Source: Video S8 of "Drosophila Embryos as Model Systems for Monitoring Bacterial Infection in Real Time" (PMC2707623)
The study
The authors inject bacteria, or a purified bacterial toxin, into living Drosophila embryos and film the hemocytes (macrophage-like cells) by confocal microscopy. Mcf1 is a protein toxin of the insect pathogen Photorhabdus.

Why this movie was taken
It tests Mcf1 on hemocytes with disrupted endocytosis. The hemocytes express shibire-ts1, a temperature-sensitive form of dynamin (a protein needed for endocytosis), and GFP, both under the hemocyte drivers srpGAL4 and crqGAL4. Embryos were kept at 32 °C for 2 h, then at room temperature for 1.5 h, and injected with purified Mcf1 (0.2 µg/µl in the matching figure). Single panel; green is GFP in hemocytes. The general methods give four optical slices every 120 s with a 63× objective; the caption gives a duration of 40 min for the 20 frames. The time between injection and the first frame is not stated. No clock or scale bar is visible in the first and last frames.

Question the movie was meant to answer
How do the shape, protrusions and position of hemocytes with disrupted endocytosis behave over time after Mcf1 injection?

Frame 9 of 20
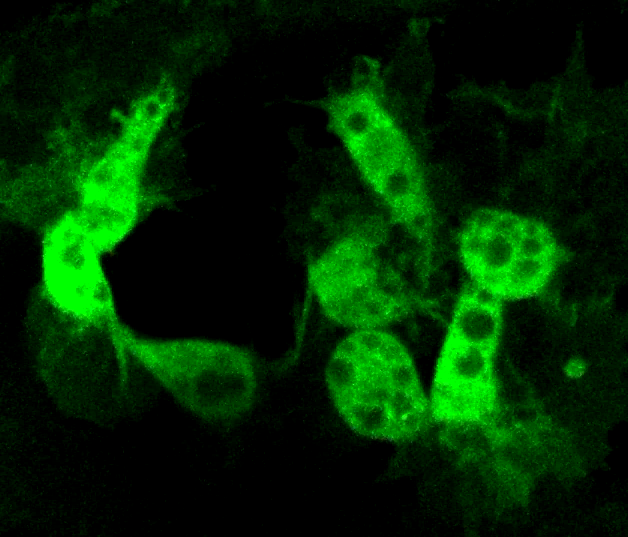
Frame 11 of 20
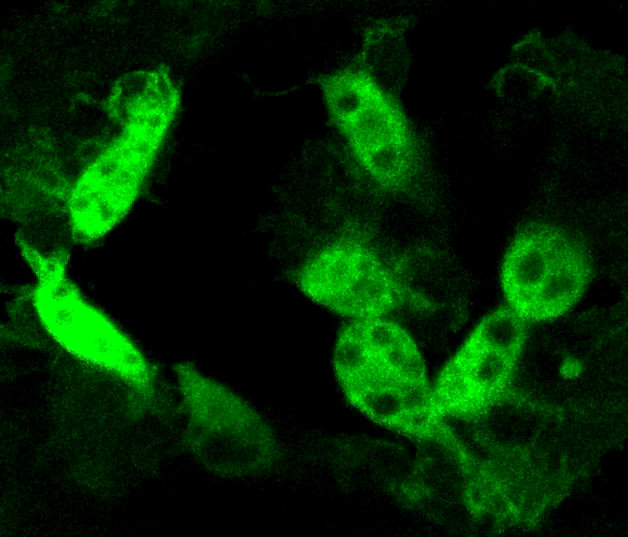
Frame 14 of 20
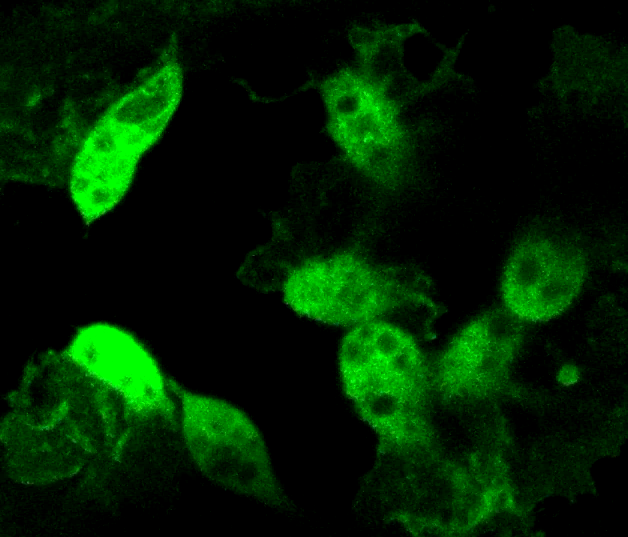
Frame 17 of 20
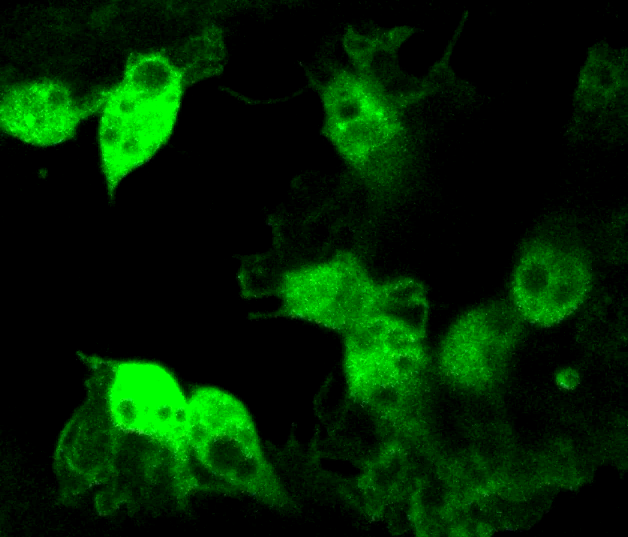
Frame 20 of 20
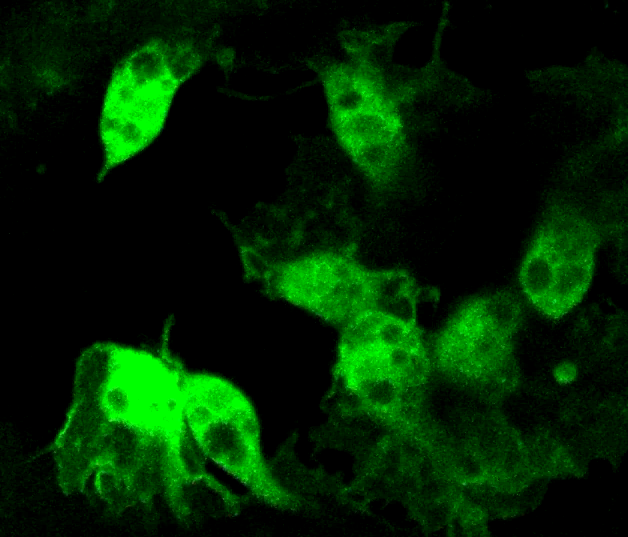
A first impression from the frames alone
A ruffle becomes a large, rounded GFP-poor compartment although dynamin should be impaired. Seen: a curved ruffle (frame 11) lengthens into a loop (12-13), becomes a continuous rim around an elongated space (14), and the space rounds up by frames 16-17 and persists. A sealed compartment would tend to relax toward a sphere. Known: macropinocytosis often needs little dynamin, and blocking dynamin in other cells can lead to compensating fluid uptake. Inference: bulk uptake remains available here. If so, toxin-containing fluid could enter without freezing the cell, so the entry route may matter more than entry itself. Dynamin recovery at room temperature is the main rival explanation.

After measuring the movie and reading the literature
One macrophage ruffle becomes a round pocket
In one fly macrophage carrying a heat-sensitive endocytosis protein, a membrane ruffle became a round pocket about 4 µm wide that looks engulfed, but a control cell did much the same and the embryo had spent 1.5 hours at room temperature, so this is most likely ordinary bulk uptake.

Three tests this idea needs cannot be run on this movie: whether the pocket seals, whether it holds toxin, and whether dynamin was impaired at filming. What follows rests on one event in one cell of S8.

Hemocytes sweep thin ruffles and are packed with dark vacuoles, mostly presumed phagosomes. In S8 they carry temperature-sensitive dynamin and have been given a toxin that normally freezes them. One cell appears to turn a ruffle into a large vacuole.

That sequence is in the pixels. In frame 10 the cell's far pole has only a small vacuole. In frame 11 a ruffle curves round a dim space; the loop lengthens in frames 12-13, looks continuous in frame 14 and is round by frame 16. Aspect ratio falls from 2.02 to 1.10 between frames 14 and 16 while area stays near 1030-1160 px, about 4 µm across. The older small vacuole stays separate, which argues against something merely coming into focus. Against closure, the area shrinks in frames 18-20 and the rim has a gap in frame 19; an earlier threshold method also failed in those frames. Of two loop sites followed in S8, the other stayed as loops.

A similar event occurs in the BSA control. In S5 a ring at a cell's edge in frames 7-11 becomes a round vacuole inside the cell in frames 12-16, though the early contours there are rough. So it was found in 1 of 5 other movies. In frozen S4 no new vacuole appears in the sampled frames. S1, S9 and S10 gave no completed event that I could trace.

The paper's Methods give 1.5 h at room temperature between the 32 °C step and injection, although the Results read as if dynamin were off. Shibire-ts defects at synapses are reversible. Even with dynamin off, fluid uptake by shibire-ts hemocytes is already reported, and the nearest paper opened filmed macropinosomes in embryonic hemocytes with dextran. Figure 5, the figure for this experiment, does not mark the event and shows labelled toxin in wild-type cells only.

The first reader described the pixels correctly, and its own rival, dynamin recovery, is the more likely account. That toxin-laden fluid enters without freezing the cell is untested. What is left is a caution: one hemocyte in the source's key movie shows what looks like bulk uptake, so non-freezing there should not be read as proof that all uptake had stopped. Labelled Mcf1 with dextran in shibire hemocytes, at 32 °C and at room temperature, would decide it.

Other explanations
Rivals 1 and 2 concern why uptake is possible; 3-5 concern what the pocket is, so the figures do not sum to 100.
1. Dynamin recovered, uptake normal (about 60%). For: 1.5 h at room temperature, reversibility at synapses, similar event in S5. Against: dynamin activity untested in this embryo.
2. Dynamin still impaired and this step does not need it (about 30%). For: fluid uptake reported in shibire-ts hemocytes at restrictive temperature (stated in a check, citing its ref 19). Against: nothing shows the block was on; the a check authors distinguish that pathway from macropinocytosis and find it Rac1-independent.
3. Still-open cup or fold that looks closed in this plane (about 20%). For: f19 rim gap, the other loop site stays loops. Against: rim above interior at all angles in f14-17, rounding, persistence.
4. Pre-existing vacuole coming into focus (5-8%). Against: none of that size at that pole in f7-10; the ruffle bounds the space from f11.
5. Phagocytosis of an unlabelled corpse (about 10%). For: these cells are full of vacuoles; bright curl inside in f15-16. Against: the space begins elongated and deformable. The curl could be a folded ruffle.
6. Compensatory uptake caused by dynamin loss (below 5%). For: none in these data. Against: a similar event in the control; no rates can be compared (1 event each).

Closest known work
Nearest: PMC5962816 (opened, keyword passages): dextran-filled macropinosomes filmed in GFP hemocytes of live Drosophila embryos after ATPγS. Same: cell type, embryo, GFP-ringed round pocket. Differs: fluid tracer, stimulated, no dynamin mutant or toxin.
PMC2728541 (opened, keyword passages): states that fluid phase still enters shibire-ts hemocytes at restrictive temperature. Same: dynamin-independent fluid uptake. Differs: cultured cells, a constitutive pathway distinguished from macropinocytosis.
PMC9653092 (opened, keyword passages): review; shibire-ts synaptic block and its reversal at permissive temperature.
PMC10716152 (opened, keyword passages): Mcf1 proposed to be endocytosed, then to translocate from acidified endosomes; entry route in hemocytes not tested in the passage read.
PMC8355319 and PMC2894058 (not opened, abstract only): ruffle shapes that make macropinosomes; virus entry by a macropinocytosis-like route not inhibited by mutant dynamin-2.
Left as new: only the setting, one such pocket in a shibire-ts hemocyte after Mcf1.

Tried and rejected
Threshold-leak segmentation fragmented the space and failed in f18-20; replaced by a radial edge tracer, itself unreliable in f12-13. Focus entry and repeated frames judged unlikely. A second ruffle-loop site in S8 was followed and did not become a visible vacuole. Frame-to-frame correlation (S8 0.827, S5 0.815, S1 0.917, S10 0.954, S9 0.955, S4 0.965) does not separate frozen S4 from moving S9 and S10, and field and format differ, so it is not used as evidence. Event rates cannot be compared with 1 event in S8 and 1 in S5.

